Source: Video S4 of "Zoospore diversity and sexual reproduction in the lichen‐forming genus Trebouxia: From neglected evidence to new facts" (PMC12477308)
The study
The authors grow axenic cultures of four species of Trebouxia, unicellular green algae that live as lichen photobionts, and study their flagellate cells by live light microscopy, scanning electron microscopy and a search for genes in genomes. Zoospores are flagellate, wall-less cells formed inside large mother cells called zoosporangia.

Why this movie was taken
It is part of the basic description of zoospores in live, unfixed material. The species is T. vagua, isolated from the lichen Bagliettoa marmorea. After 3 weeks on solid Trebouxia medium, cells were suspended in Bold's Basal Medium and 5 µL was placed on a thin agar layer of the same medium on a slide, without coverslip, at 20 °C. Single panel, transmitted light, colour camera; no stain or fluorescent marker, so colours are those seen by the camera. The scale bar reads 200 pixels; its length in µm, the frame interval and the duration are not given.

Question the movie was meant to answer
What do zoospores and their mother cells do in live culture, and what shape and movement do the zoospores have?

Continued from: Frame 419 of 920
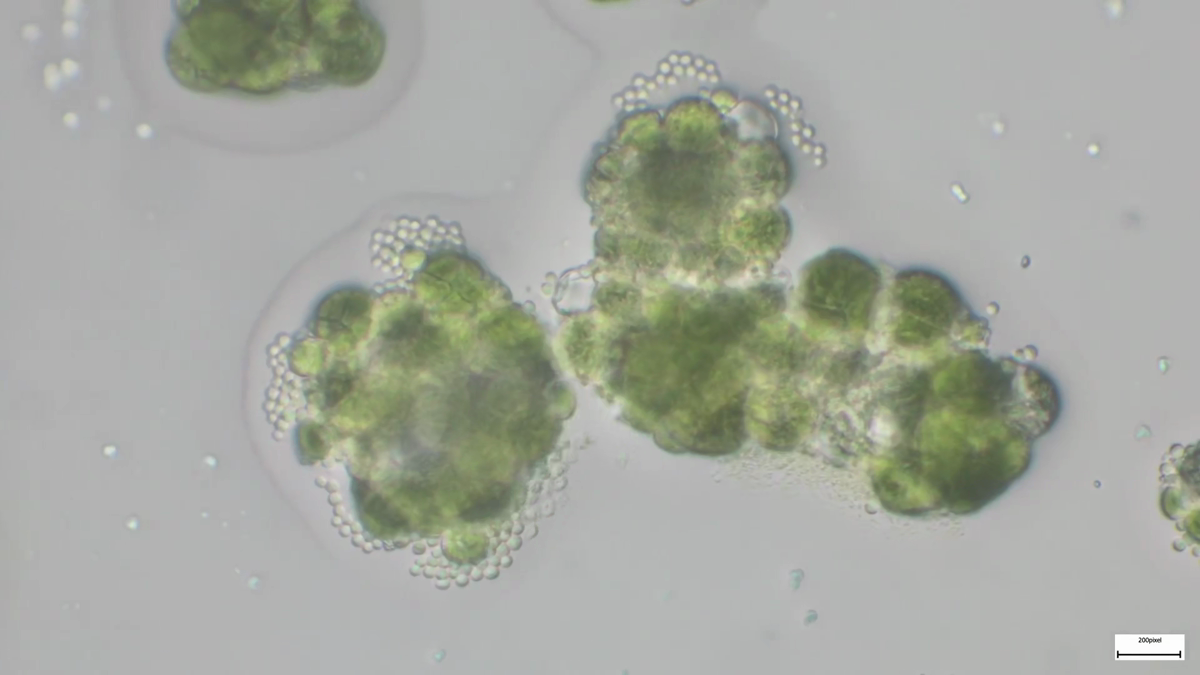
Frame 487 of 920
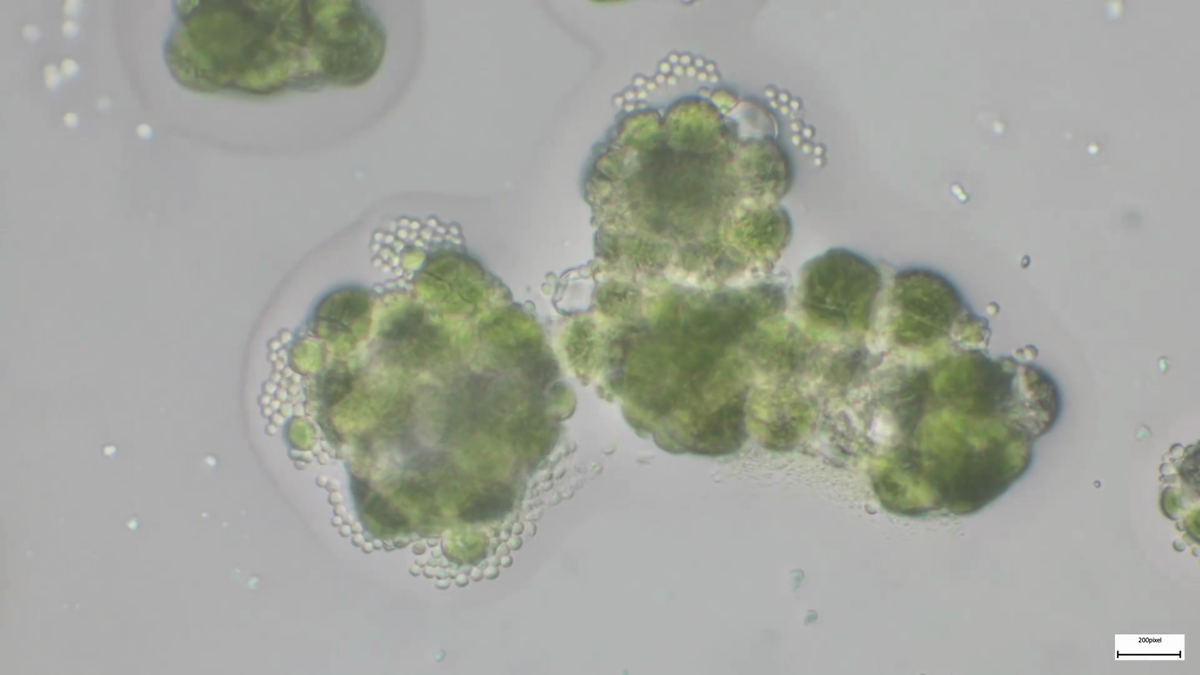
A sudden slip has occurred on the outer flank of the left clump, probably because strain built up within the clump gave way. Around frame 473, after a long stretch of slow creep, the small green cell between the two older pale groups rolls and jumps outward by about half a daughter-cell diameter within a few frames, then holds its new place. It stays green and full, so it did not itself discharge. The jump is confined to this flank, while swimmers elsewhere continue without a break, so it is not a gap in the recording. Several round pale daughters become clear just below it, and more on the inner side of the group above; they were probably uncovered by the roll, as they stay clustered and still.

On the gap side, zoospores return to mid-gap in numbers and again reach the central clump's underside. Some also begin to enter the narrow contact between the two clumps, from about frame 445, so they are now squeezing along the clumps' surfaces. No flagella are resolved.

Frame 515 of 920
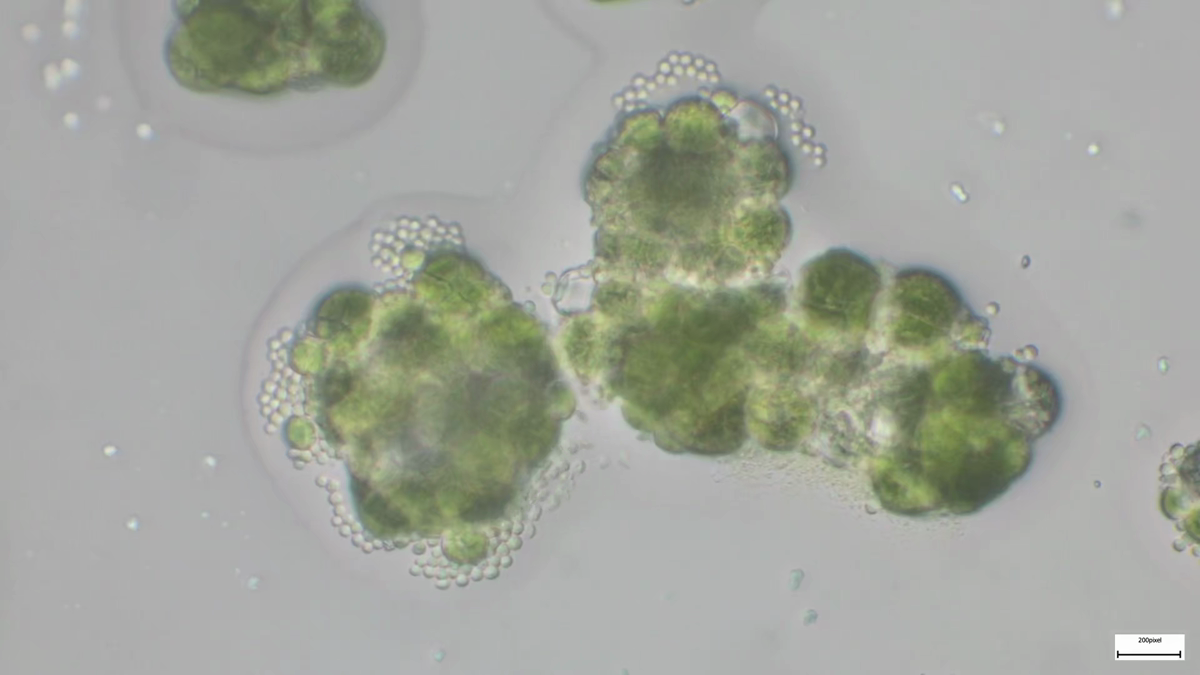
The outer flank of the left clump has returned to slow creep after its sudden slip, so the strain behind the jump is largely relieved. The small green cell stays in its new place, still full and green. The pale daughter cells above and below it keep their neighbours and round outlines, with a very slight outward creep that the film edge shares. The cells exposed by the slip neither spread nor reorder, so they behave like the older, settled or walled daughters.

All individual movement is on the gap side. Zoospores thin out beneath the central clump, while the crowd along the left clump's flank persists and several cells move up to the narrow contact between the clumps, where they turn and jostle. They therefore keep to the clumps' surfaces and do not spread into open medium. No flagella are resolved, and no sporangium visibly opens.

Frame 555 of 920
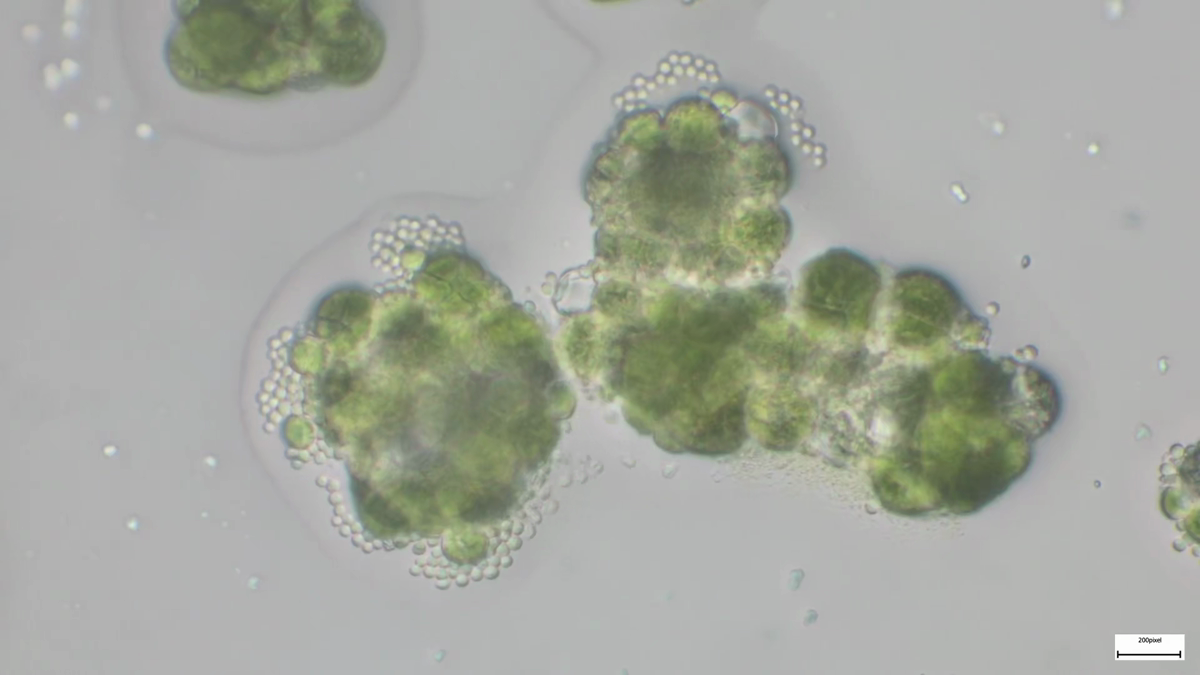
The zoospores move out again beneath the central clump. A broad cell with one pointed end keeps its place off the others and drifts slowly along the underside of the central clump through most of the interval, while behind it a loose group of rounder cells advances from the left clump's flank and others keep turning at the narrow contact between the clumps. Cells move at different speeds and in different directions, so individual swimming explains this better than flow or a push from behind. The pointed end may mark the front of the cell, but no flagella are resolved.

On the outer flank of the left clump, slow outward creep continues, so the strain behind the earlier slip was not fully spent. The small green cell edges outward, still full and green, and the pale daughters and film edge move with it by less; the lower chain stays fixed. The daughters remain round and packed, as expected of settled or walled cells being carried.

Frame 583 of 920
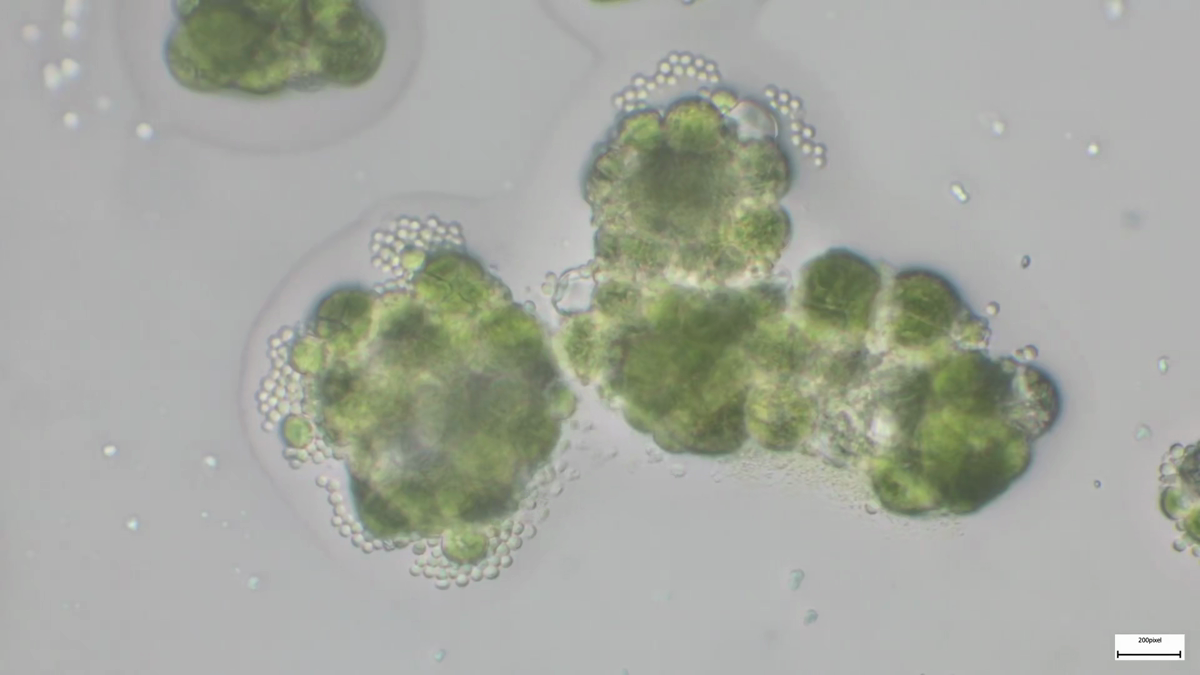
Zoospores have now passed through the narrow contact between the clumps. Around frames 569-583 a slender cell moves in the small bay on the far side, near the empty-looking wall, and along the left clump's margin, where nothing had moved before. This widens the range of the batch from one side of the contact to the other.

In the gap, the loose group off the left clump's flank breaks up. Some cells swing along the underside of the central clump, where one broad cell moves slowly and steadily outward, and others turn back or head for the narrow end. The same cells look round, then narrow, within a few frames, as turning, non-spherical cells would. Together these paths rule out a single flow and strongly favour swimming, although flagella are not resolved.

On the outer flank, the small green cell and the pale daughters around it creep outward only very slightly, while the lower chain stays fixed. The daughters remain round and keep their neighbours. No sporangium visibly opens.

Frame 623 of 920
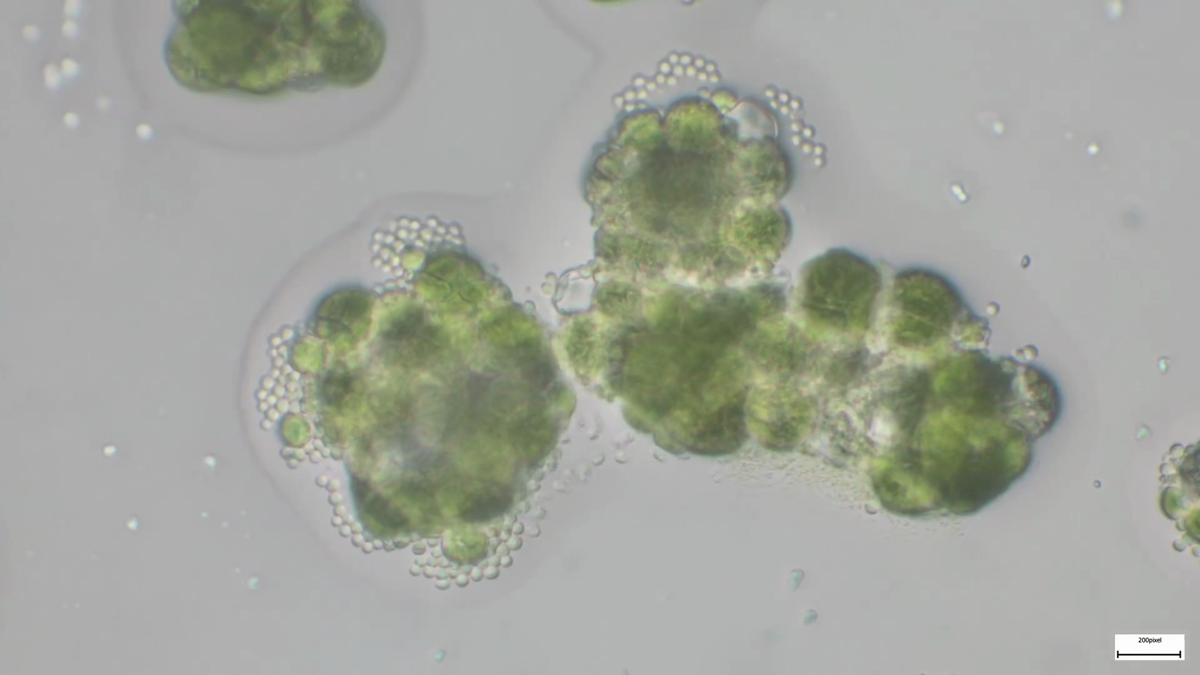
Zoospores swing back from beneath the central clump into the middle of the gap. The underside of the central clump, busy at first, is nearly cleared, while several cells, some elongate, now swim in mid-gap off the left clump's flank. They are spaced apart and differently oriented, which fits another bout of independent swimming. The crowd along the flank persists and a few cells still turn at the contact between the clumps. No flagella are resolved, and fresh emergence could also supply some of these cells.

On the outer flank, the small green cell and the pale daughters around it creep very slightly outward as one unit, while the lower chain stays fixed. The daughters remain round and keep their neighbours, so slow residual strain within the clump is still the likely cause. No sporangium wall visibly opens.

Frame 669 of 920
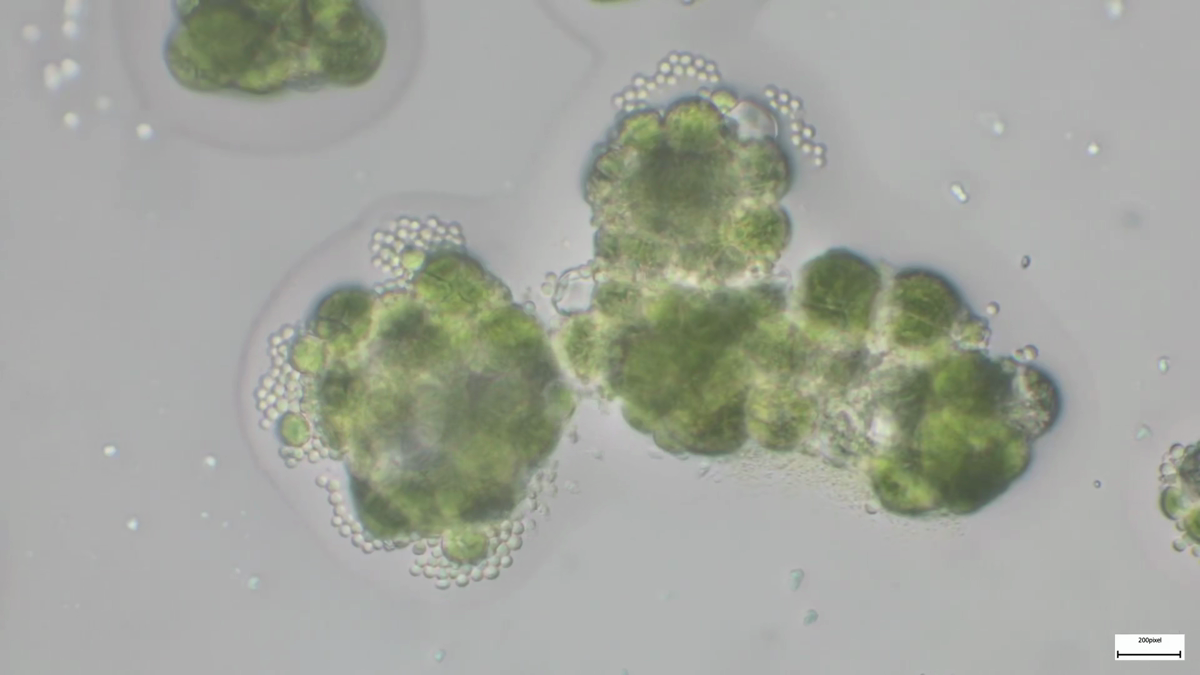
The zoospores have largely left the gap again. They first spread toward the underside of the central clump, then disappear singly from mid-gap, some at the central clump's edge and some at the narrow contact, until only a few scattered cells remain. One or two move in the bay on the far side of the contact, near the left clump's margin, so part of the batch is leaving by that route. The crowd along the left clump's flank is also sparser, which suggests that departures now outnumber new arrivals. Others may have slipped under a clump or left the focal plane.

On the outer flank, the small green cell and its pale neighbours creep outward very slightly, and the daughters stay round and in order, as expected of settled or walled cells. No sporangium visibly opens.

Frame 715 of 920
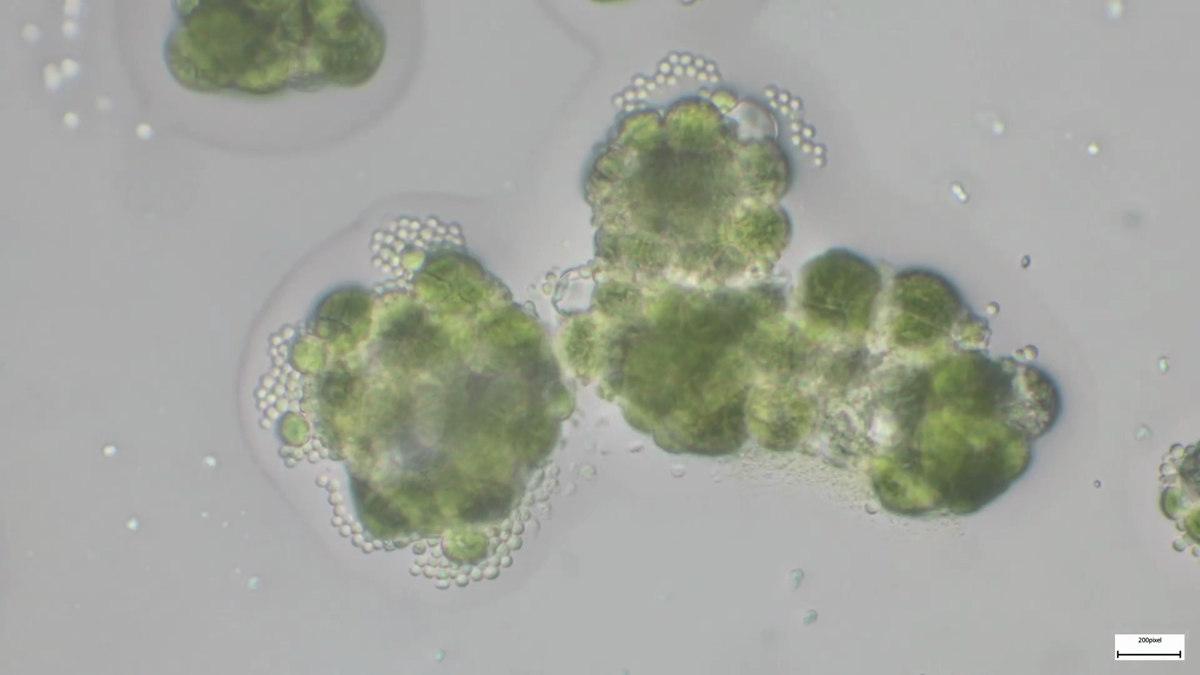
The zoospores re-enter the gap and also gather beside the empty-looking wall. The crowd along the left clump's flank thickens again from about frame 695, and cells move out from it and from the narrow contact into mid-gap and toward the underside of the central clump, turning between round and narrow outlines. On the far side of the contact, several mobile cells jostle against the empty wall and the left clump's margin. Either cells hidden beneath the clumps have come back or more have emerged; the movie cannot tell these apart. No flagella are resolved.

On the outer flank, the small green cell and its round pale neighbours now hold still, so the residual creep has essentially stopped. Green cells deeper in the left clump still change outline and density slightly, probably through settling or a shift in focus; no sporangium visibly opens.

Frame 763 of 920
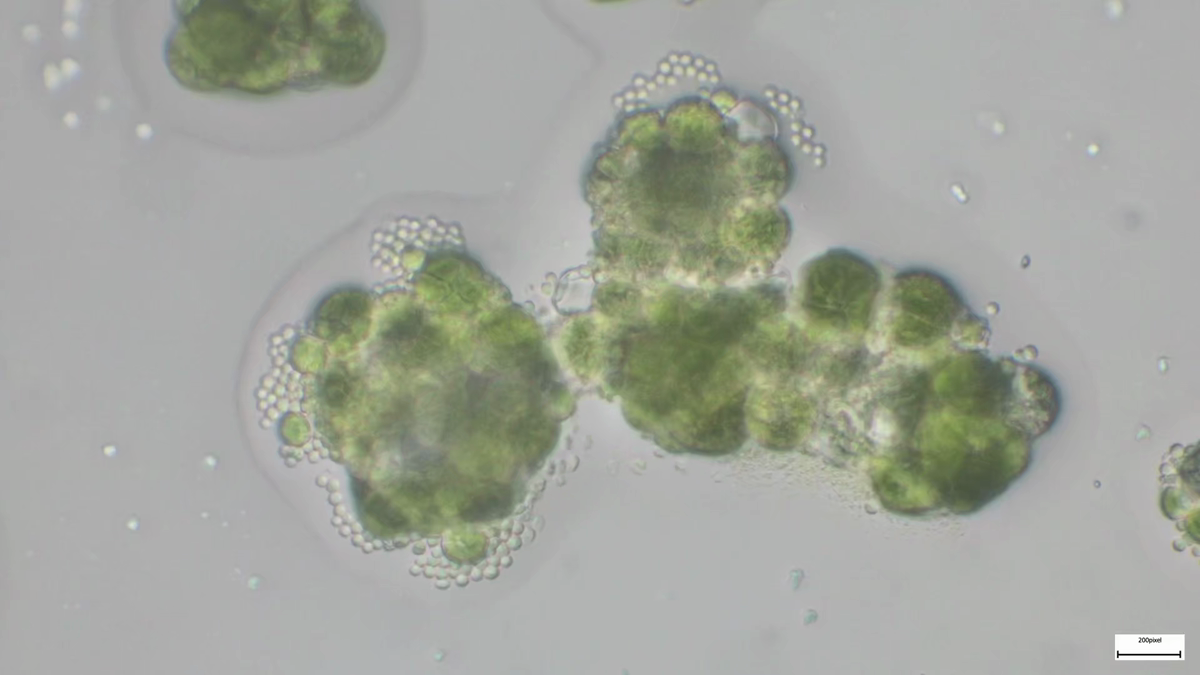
The zoospores shift outward along the clumps in both directions, leaving mid-gap emptier. Below the contact, cells spread to the underside of the central clump, where more of them now wander, and the middle of the gap clears late in the interval. Above it, at least one swims across the small bay past the empty-looking wall to the flank of the upper clump. Others keep turning in the narrow contact and along the left clump's flank. The swimmers thus follow the surfaces of the clumps; nothing shows whether they are attracted to the clumps or held there by the shape of the liquid film. No flagella are resolved.

On the outer flank, the small green cell, the round pale daughters and the film edge hold still, so the strain behind the earlier slip is largely spent. The paler area inside the left clump changes outline subtly, which fits slow settling around a hidden, emptied sporangium, but no wall opening is visible.

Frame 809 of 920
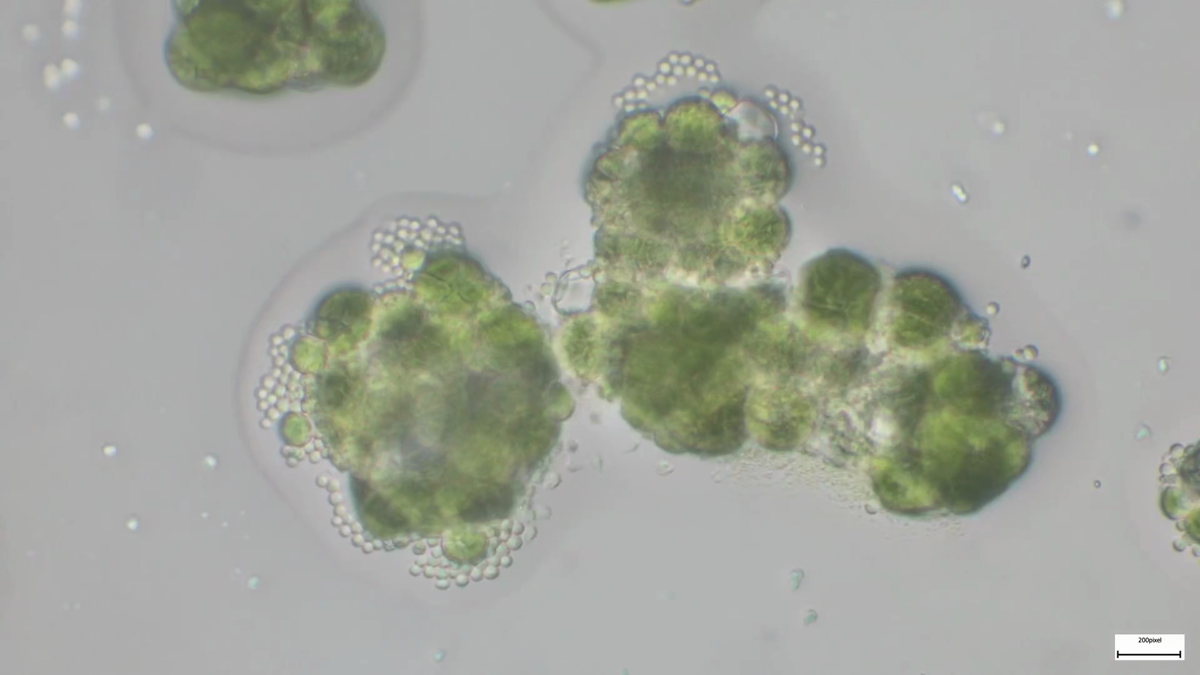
The zoospores keep to the edges: mid-gap empties completely for a while, near frame 800, and only begins to refill at the end. The missing cells have not all gone. Two rounded ones stay close to the underside of the central clump, the crowd along the left clump's flank remains, and a stream of small, narrow profiles works through the contact between the clumps to the empty-looking wall, with some beyond it by the end. The batch is therefore redistributing along the clumps. No flagella are resolved.

On the outer flank, the round pale daughters keep their neighbours and the small green cell eases inward only minutely. Between it and the large dark cell below, the clump's margin has changed: it reaches a little further over the dark cell and looks more granular, with small bodies shifting inside it. Daughters may be gathering beneath the margin there, but no sporangium wall visibly opens and nothing emerges yet.

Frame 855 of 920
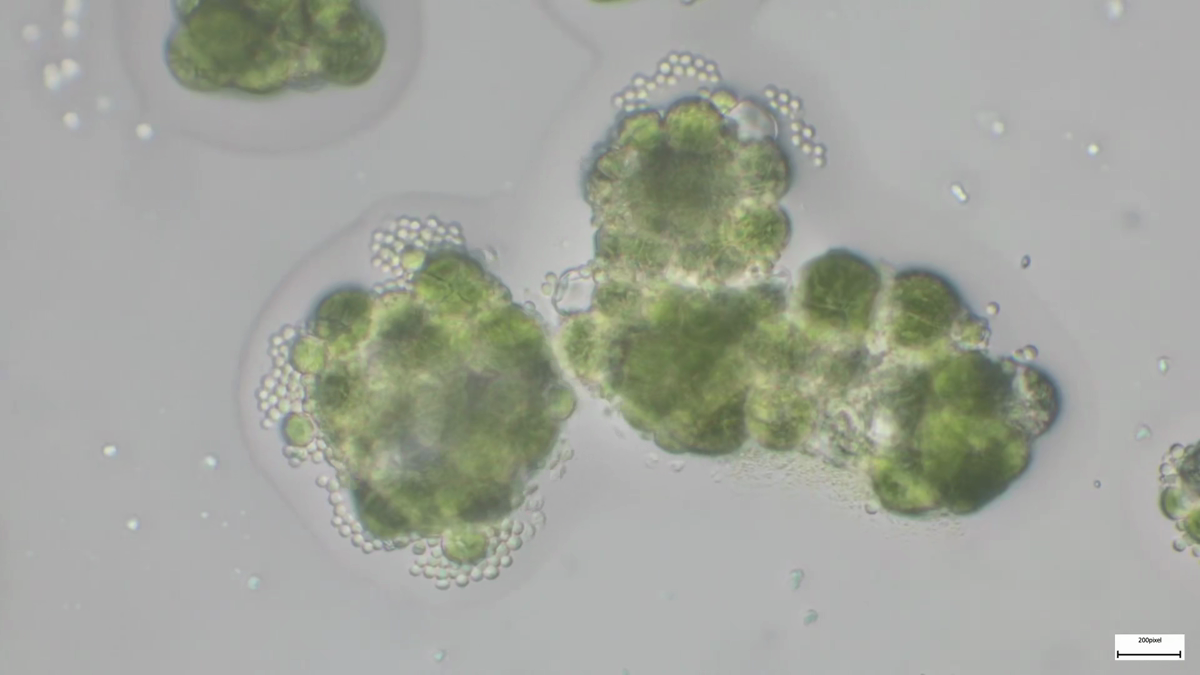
Zoospores are now spreading on the far side of the contact. Several narrow cells leave the area of the empty-looking wall, cross the small bay, and follow the left clump's upper margin until one reaches the old group of round pale daughters there. In the gap, a short burst of swimmers fills the middle around frame 820 and then disperses, leaving a few near the central clump's underside. The crowd along the left clump's flank falls to its sparsest since it formed, so the batch is dispersing from its point of release.

On the outer flank, the small green cell draws inward by a fraction of a cell width, the reverse of its earlier creep, and the pale daughters and film edge follow by less. Below it, the granular margin bulges further over the large dark cell, and in the last few frames irregular bodies begin to slide out from under it. This resembles the start of the earlier discharge on the gap side and may be a second release, although no wall opening is visible.

